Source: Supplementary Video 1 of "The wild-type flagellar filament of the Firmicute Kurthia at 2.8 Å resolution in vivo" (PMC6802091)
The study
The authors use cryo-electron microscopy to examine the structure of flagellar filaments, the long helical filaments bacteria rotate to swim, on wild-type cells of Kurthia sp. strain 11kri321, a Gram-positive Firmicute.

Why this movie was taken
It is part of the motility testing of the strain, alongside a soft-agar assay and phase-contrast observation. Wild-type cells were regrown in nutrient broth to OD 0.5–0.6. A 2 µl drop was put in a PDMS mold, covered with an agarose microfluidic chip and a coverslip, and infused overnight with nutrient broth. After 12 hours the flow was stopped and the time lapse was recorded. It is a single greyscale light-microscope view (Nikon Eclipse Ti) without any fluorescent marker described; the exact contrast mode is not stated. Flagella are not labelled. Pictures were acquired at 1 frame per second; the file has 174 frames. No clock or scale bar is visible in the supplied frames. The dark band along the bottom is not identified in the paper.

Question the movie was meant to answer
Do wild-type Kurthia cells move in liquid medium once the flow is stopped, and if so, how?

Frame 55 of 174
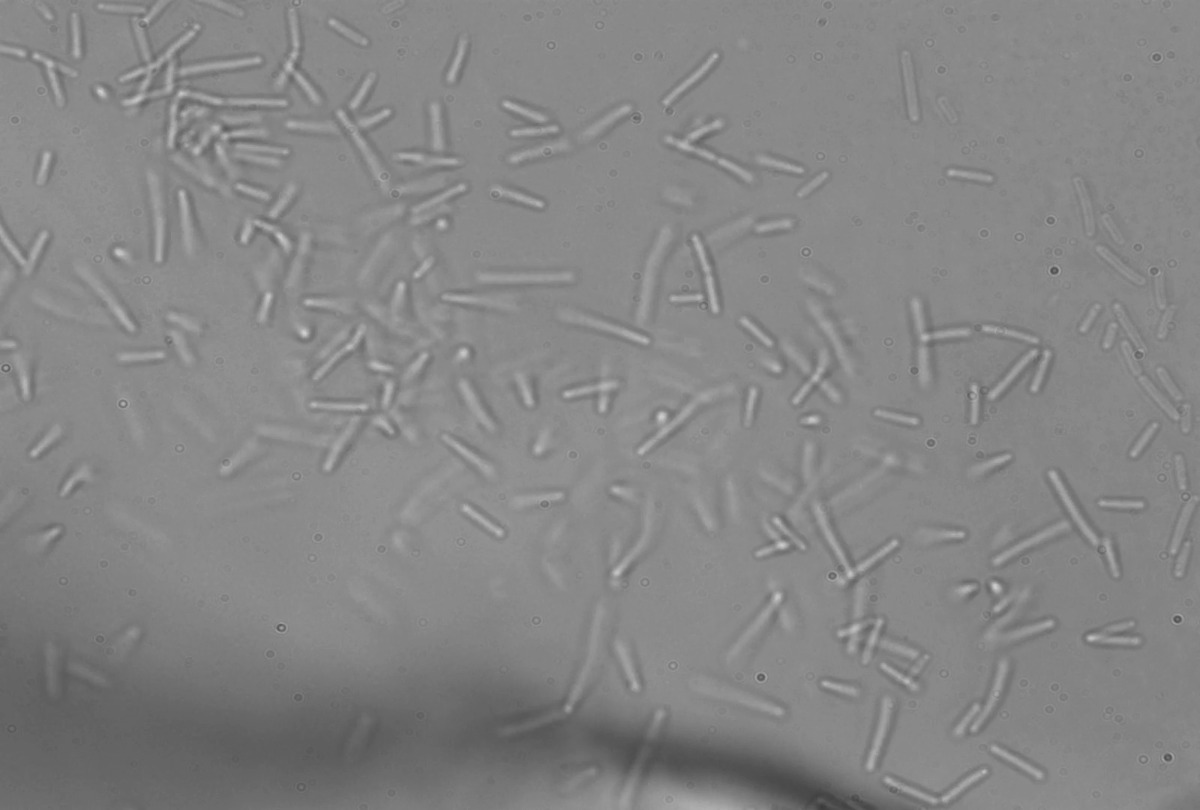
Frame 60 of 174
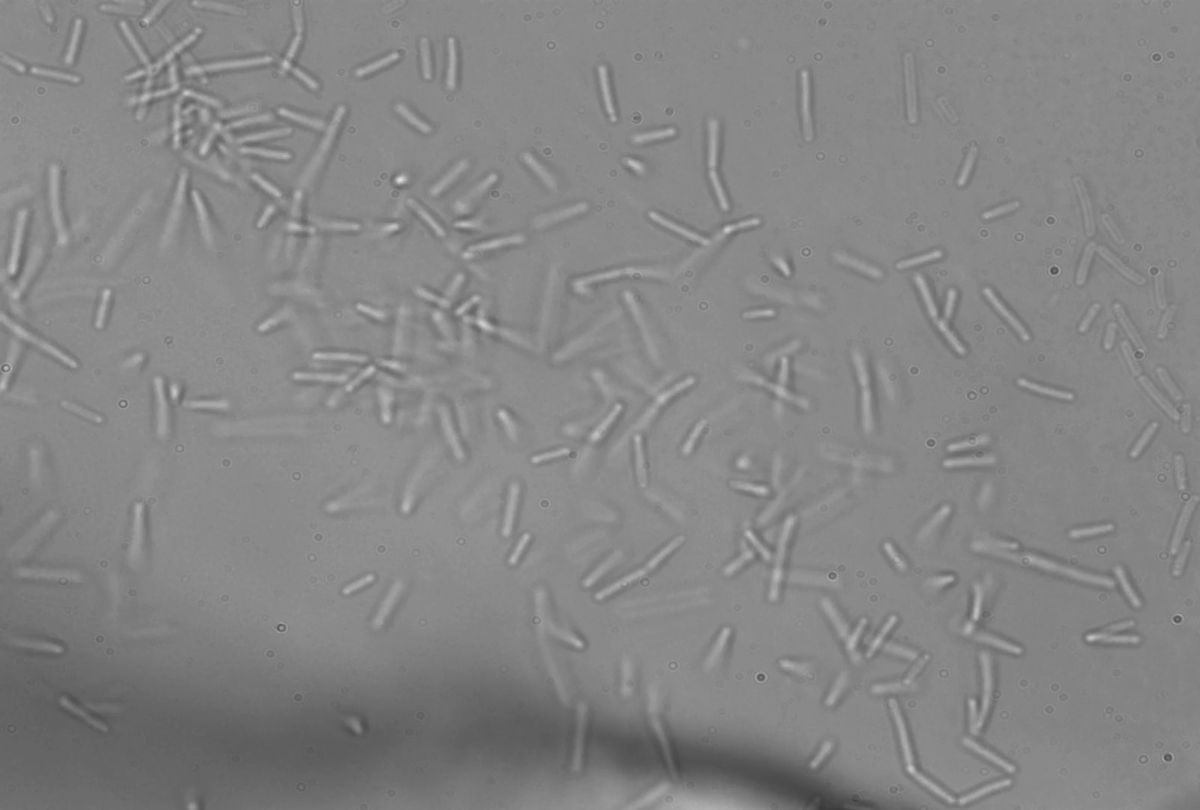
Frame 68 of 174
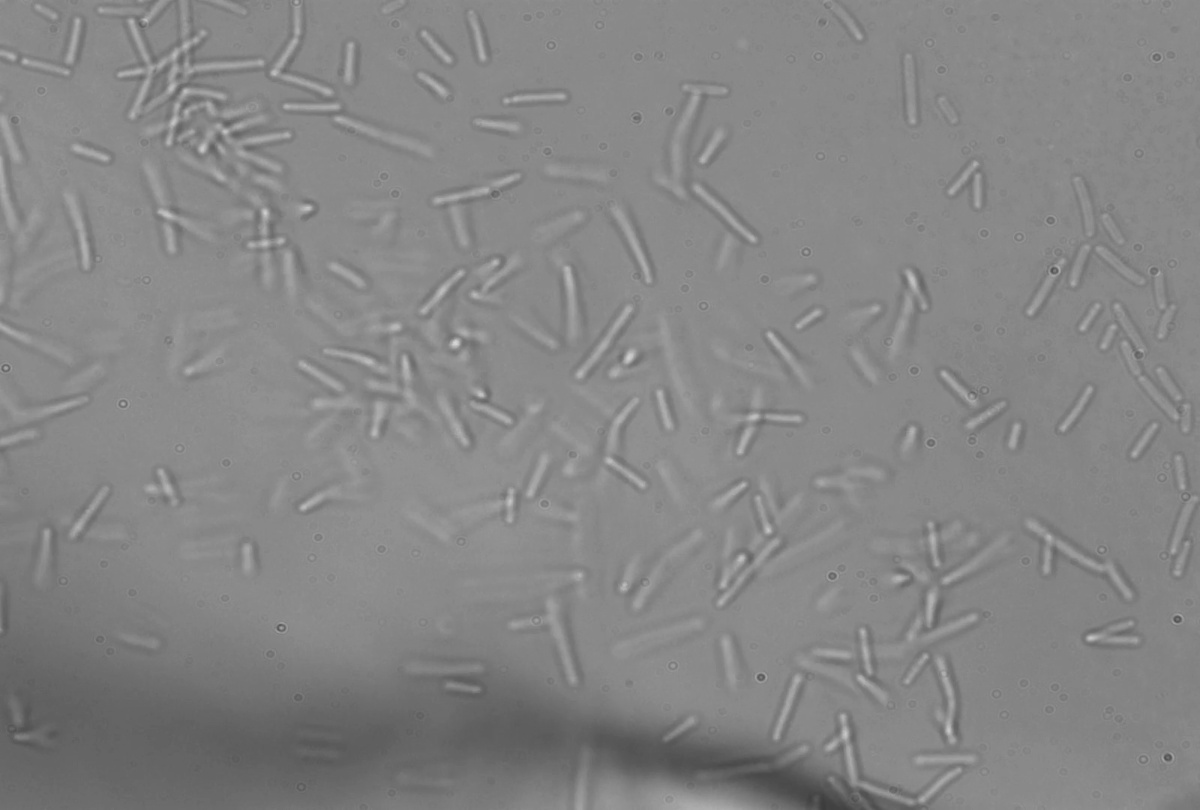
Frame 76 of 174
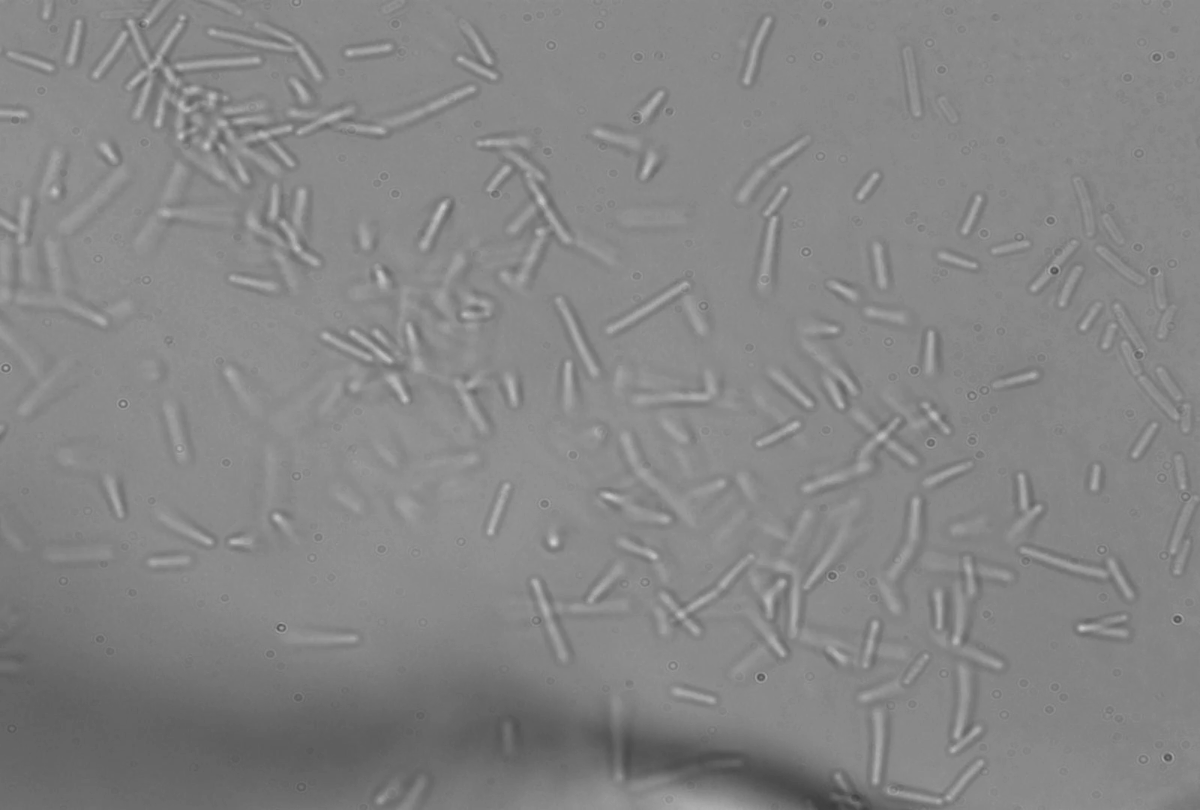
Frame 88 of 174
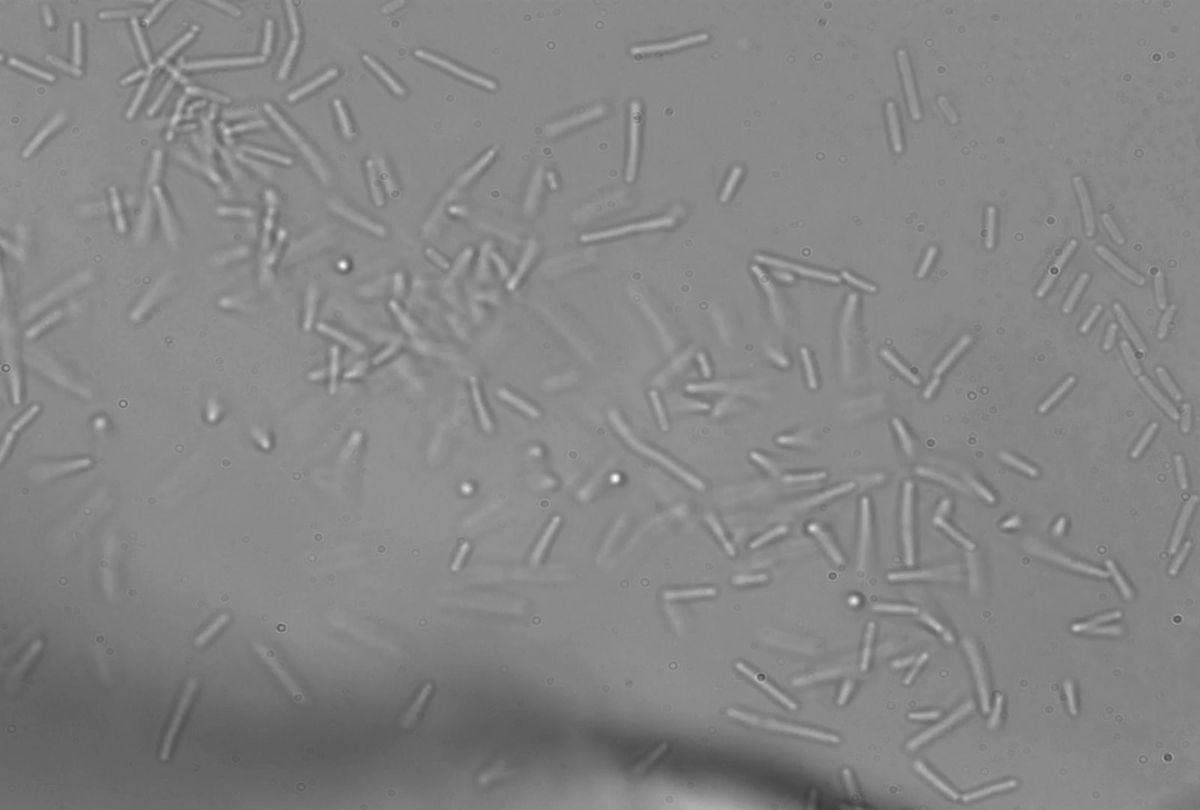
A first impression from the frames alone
A lone rod with no neighbour in contact appears to dwell for about 90 s at one spot, rocking, and is later gone. Seen: in most sampled frames from about 55 to 144, a steep, slightly faint rod occupies almost the same position. It tilts modestly one way (around 109, 124-139) and the other (around 143-144). I cannot find it there by about 149. It is not part of a tangle or chain, so neighbours pushing it is a weaker explanation than for the held chains in the notes. Inference: a transient surface attachment, probably near one pole or at a patch, that allows a limited arc. It is the cleanest case here for separating Brownian rocking on an elastic hold from flagellar torque. Limits: identity across unsampled frames is assumed, and different rods could visit the same spot.

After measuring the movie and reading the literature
One rod pins, creeps, then loosens again
One long bacterium near the edge of the area where cells move almost stops for about 85 seconds, tilts and creeps in small irregular jumps, then loosens and stays nearby; whether it was stuck to the glass, wedged in a thin gap or simply slowed by the wall was not tested.

Why this rod stops was not tested: the movie has no depth, no motor-blocked control and only one frame per second. What follows describes one rod, held once.

A single long rod can be tracked from frame 26 to the end. It moves loosely until 50, settles within about four frames, and stays nearly immobile from 55 to 139, about 85 seconds. It does not vanish. It shifts between 139 and 140, is loose by 146, and is about 32 px from the spot in frame 174. The first reader lost it because its position and angle changed.

While held, its median step is 1.07 px and 0.85 degrees per second, against 15.1 px and 10.6 degrees later. The stuck short rod beside it gives a noise floor of 0.11 px and 0.30 degrees, from 28 usable frames. The held rod keeps one angle, then jumps to another. Total turning of 172 degrees leaves 25 net, and no point on its axis stays put. A simple elastic tether at one pole therefore fits poorly, although an off-axis point fitted somewhat better and fast rotation would be invisible.

Neighbours do not explain most of the creep: step size is unrelated to distance, yet 6 of 20 large events had a neighbour within 40 px. A short rod touches the long one at frame 140, when it shifts 21 px. The earlier touch at 127-128 had no such effect. One release in two contacts cannot show cause.

Position is suggestive. The spot lies at the edge of the visited area, and slow rods collect near the right edge. The held rod is paler in all five focus-matched comparisons, but the difference shrinks from 5.0 to 1.5. A thinning gap would fit, as would plain glass contact. The absence of end-on detections here was not normalised for low rod numbers. Against wedging, the rod moves freely 25-65 px away. Brownian motion slowed by a wall is not fully excluded: the lowest bulk estimate, 3.6 px rms, is not far above the held 2.5.

One other rod settles briefly beside the stuck file and slides off, seen by eye only. The picture seems squeezed vertically by about 0.9, which mimicked a length change.

The paper uses the movie only to show motility. Reversible attachment, re-forming tethers and trapping are known in other bacteria. This is an ordinary, clearly traced example.

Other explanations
1. Reversible adhesion to flat glass through several contacts (about 33%). For: creep, plateaus, no pivot, paleness. Against: only the rim position, which is weak.
2. A passive or motor-paused rod slowed by wall drag (about 8%). For: bulk Brownian rms is 3.6-11.4 px and 3.9-11.9 deg per s over the assumed pixel sizes, and held rms (2.5 px, 3.1 deg) is not far below the lower end; the early loose rms (8.5 px) lies inside the translational range. Against: held medians are much smaller, and steps change abruptly at 50-55 and 139-146.
3. One elastic pole or flagellar tether (about 6%). Against: no on-axis pivot, plateaus, still-growing angular displacement. An off-axis point fitted somewhat better (4.1 px v 6.4 px uncorrected). Fast rotation would alias at 1 frame/s.
4. Neighbours cause the motion (about 4%). Against: step v gap Spearman -0.02, p=0.88; angle -0.03, p=0.79; the seven larger steps at 102-110 have neighbours 43-76 px away. For: 6 of 20 large events have a neighbour within 40 px, and pushes between frames are unseen.
5. Different rods or splicing (about 1%). Against: frame-by-frame continuity while held, length 78.0 held v 78.6 loose, normal frame differences. In the loose phase, identity across steps up to 43 px is inferred.

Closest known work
Nearest: PMC7042694 (opened by passages), Pseudomonas reversible attachment, cells landing, staying and detaching. Same: reversible stay at a surface. Differs: species, pili, flow cell, lineage times.
PMC5491521 (opened by passages): cocci on glass with tethers that detach and re-attach and slowly rising displacement. Same: creep while held. Differs: nanometre vibrations; whole-cell attachment is irreversible.
PMC6855561 (opened by passages): antibody-tethered Pseudomonas stop spinning and attach along the long axis, or detach.
PMC12423643 (opened by passages): surface dwell of swimmers, not pinned cells.
PMC6502825 (abstract only): E. coli transiently trapped in pores, then hopping.
PMC5922800 was not available.
Left as new: only that one Kurthia rod shows it, with its creep traced frame by frame.

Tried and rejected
Single on-axis pivot: not found. Gaussian angle about one mean: not supported, though the test ignores correlation between frames. Neighbour gap as driver of steps: no correlation. A long loose tether after 146: gyration radius 23.6 v 35.3 px for a random walk with the same steps, p=0.08; for 35-46 p=0.39; not claimed. Apparent length change (81 v 88 px): explained by the vertical squeeze. My earlier statement that other rods 'arrive and stay' is withdrawn: several tracks that start late are fragments of rods already there, since detection depends on focus (visible at frame 50). My earlier statement that wall drag cannot explain the hold is also withdrawn. Identity before frame 26 was followed only by eye and is not used. Not runnable here: depth, faster imaging, motor-blocked control.

